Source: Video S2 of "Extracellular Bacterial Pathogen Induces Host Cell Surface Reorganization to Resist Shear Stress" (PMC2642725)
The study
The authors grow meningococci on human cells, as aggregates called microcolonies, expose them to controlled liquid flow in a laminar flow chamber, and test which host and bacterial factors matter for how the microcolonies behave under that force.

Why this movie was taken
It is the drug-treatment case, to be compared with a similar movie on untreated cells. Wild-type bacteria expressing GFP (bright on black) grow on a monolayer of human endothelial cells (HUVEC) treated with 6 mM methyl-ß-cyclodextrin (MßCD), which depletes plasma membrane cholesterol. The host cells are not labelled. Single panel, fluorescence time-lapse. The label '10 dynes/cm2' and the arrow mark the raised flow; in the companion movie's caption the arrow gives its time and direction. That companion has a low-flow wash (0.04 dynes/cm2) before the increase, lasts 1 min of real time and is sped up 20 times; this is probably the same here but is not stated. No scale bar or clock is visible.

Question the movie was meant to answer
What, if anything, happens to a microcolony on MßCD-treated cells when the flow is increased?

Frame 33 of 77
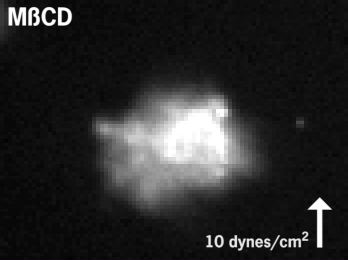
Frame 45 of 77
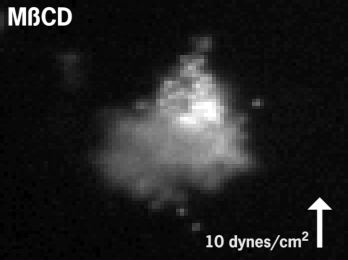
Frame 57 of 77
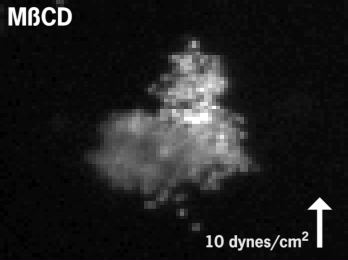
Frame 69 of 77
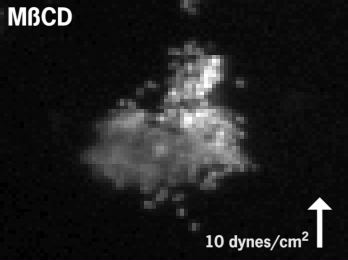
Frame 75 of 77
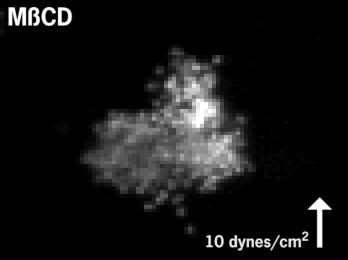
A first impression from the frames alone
One colony splits into an arrested basal layer and a mobile, flowing upper phase. Seen: after stripping, the base keeps its outline and several fixed grains, while the wedge attached to it changes shape, opens gaps and moves clumps between almost every pair of images. Before the flow rise the margin of the whole colony was reshuffling. Known: type IV pilus retraction makes meningococcal aggregates rearrange, and host contact can immobilise bacteria. Inference: bacteria touching the cholesterol-depleted membrane are mechanically arrested, while those held only by pili yield and flow. The weak plane would then lie between the first layer and the layers above, not between bacteria and host. MßCD would spare basal anchorage but remove whatever ties the upper layers to it. The background asks whether the colony resists, not which interface fails.

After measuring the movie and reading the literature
Flow strips colony to a nearly still base
In one filmed meningococcal colony on cholesterol-depleted cells, the bacteria left on its original footprint after fast flow barely move while those trailing downstream keep rearranging; the paper already reports that only the cell-contacting layer survives, and the stillness did not recur in the one other stripped colony filmed.

The first reader's contrast is real in this one colony. When the flow takes hold, the colony on cholesterol-depleted cells loses its bulk, and a bright wedge is drawn downstream as the base dims. The file has 20 distinct images, several out of focus, and the last has altered contrast, so I compared images 51-69.

Fine texture in the right half of the base stays almost the same from one image to the next (mean correlation 0.95), while the wedge changes much more (0.46-0.47). The two are similarly sharp, and equal blur leaves the gap. Drift is negligible. The old footprint is steadier than the wedge in every brightness class, though brighter footprint is less steady than dim.

'Arrested' is too strong. The left half is softer and its edge creeps; over the whole interval base right falls to 0.65 and base left to 0.45. The base shrank by about 30% during stripping before it settled. Base brightness is close to one isolated grain, consistent with one layer.

The main reading is the paper's own. MßCD colonies are disrupted by flow, leaving a monolayer in direct contact with the cell, shown as flat remnants and a confocal section. MßCD reduces projections and ezrin recruitment, and the model has upper bacteria lost because projections no longer reach them. A monolayer also survives on antibody-coated glass. The paper calls treated colonies less tightly associated with the cell, so fully spared anchorage is not established.

The mobility difference is what I did not find in the figures or passages read, and it recurs in 0 of 1 testable movie. The pilV strain also fails to induce projections, yet its stripped remnant keeps rearranging (0.45-0.67, even with almost no net loss). Translation does not explain this, and blur matching explains only a little. The untreated base is never exposed. So a still base is seen in 1 of 2 stripped colonies. Host contact as its cause is inferred; nothing here measures height.

Mobility classes are known in gonococcal colonies, where the surface moves and the core does not, and membrane spreading along pili gives a basis for tying upper bacteria to the host. Whether the wedge moves by pili or passively is unresolved.

A useful next step is fast confocal imaging of many stripped colonies, treated, repleted and pilV, tracking only bacteria shown to touch the membrane. The conclusion is ordinary, with one small open contrast.

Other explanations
1. Survivor selection: loosely held, mobile bacteria washed off, so stable ones remain. For: base area fell about 30% during stripping. Against: pilV is stripped too and stays mobile. 40% to contribute; overlaps the main account.
2. Blur hides movement in the base. For: base left is soft. Against: base right is as sharp as the wedge and equal blur leaves the gap. 10% for the whole contrast, likely for part of base left.
3. Wedge motion is passive waving or shedding in flow, not pilus-driven. For: tip moves up and down (y 54 to 25 to 52, images 51-72) and lies downstream. Against: nothing decisive. 50%.
4. Shell and core motility as in gonococcal colonies. For: reported without flow. Against: here the thin base, not a buried core, is still. 15%.
5. MßCD itself slows the bacteria or alters the host surface. For: pilV remnant stays mobile. Against: one colony each, different strain and apparent scale. 15%.
6. The pilV contrast is a focus effect. For: S3 focus varies (contrast 0.15-0.29) and isolated grains there range 0.62-0.99. Against: equal or unequal blur raises pilV to at most 0.76, against 0.94-0.99 for base right. 15%.

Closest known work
PMC2642725 (source, opened in parts) is nearest: same weak plane, surviving contact layer and missing link to upper layers. Left as new: only the measured mobility difference between base and wedge in 1 colony, and its absence in 1 pilV remnant.
PMC6224386 (opened by keyword): gonococcal microcolonies have a motile outer layer and a nearly immobile core. Same two mobility classes; no flow, and the immobile cells are buried rather than basal.
PMC6202395 (opened by keyword): host membrane spreads along type IV pili and gives colonies coherence against shear. Explains the upper-layer tie; no basal arrest in the passages read.
PMC5461506 (opened by keyword): receptor clusters strengthen meningococcal binding under shear; not layer mobility.
PMC4449605 (not opened; abstract opening in search only): motility of free meningococci.

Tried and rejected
Stage drift as the cause of wedge motion: lower margin fixed to 0.1 px or less.
Defocus as the cause of the still base: rejected for the right half; not rejected for part of the left half.
Repeated frames: only distinct images compared.
Brightness as sole driver of mobility: footprint is steadier in every brightness class, though brightness has some effect.
pilV motion as translation: best-shift matching barely raises the remnant (0.45-0.67), while a single pilV bacterium that shifts several pixels is recovered from 0.41 to 0.94, so the measure sees translation.
pilV motion as mere loss: pairs with under 1% net loss still give 0.45-0.67; exchange of bacteria is not excluded.
pilV motion as focus change: matching blur raises remnant means only from 0.52 to 0.61; blurring one image against itself gives 0.99-0.78. Reduced but not excluded, since isolated pilV grains also vary (0.62-0.99).
Image 75 as evidence of change: display reset.

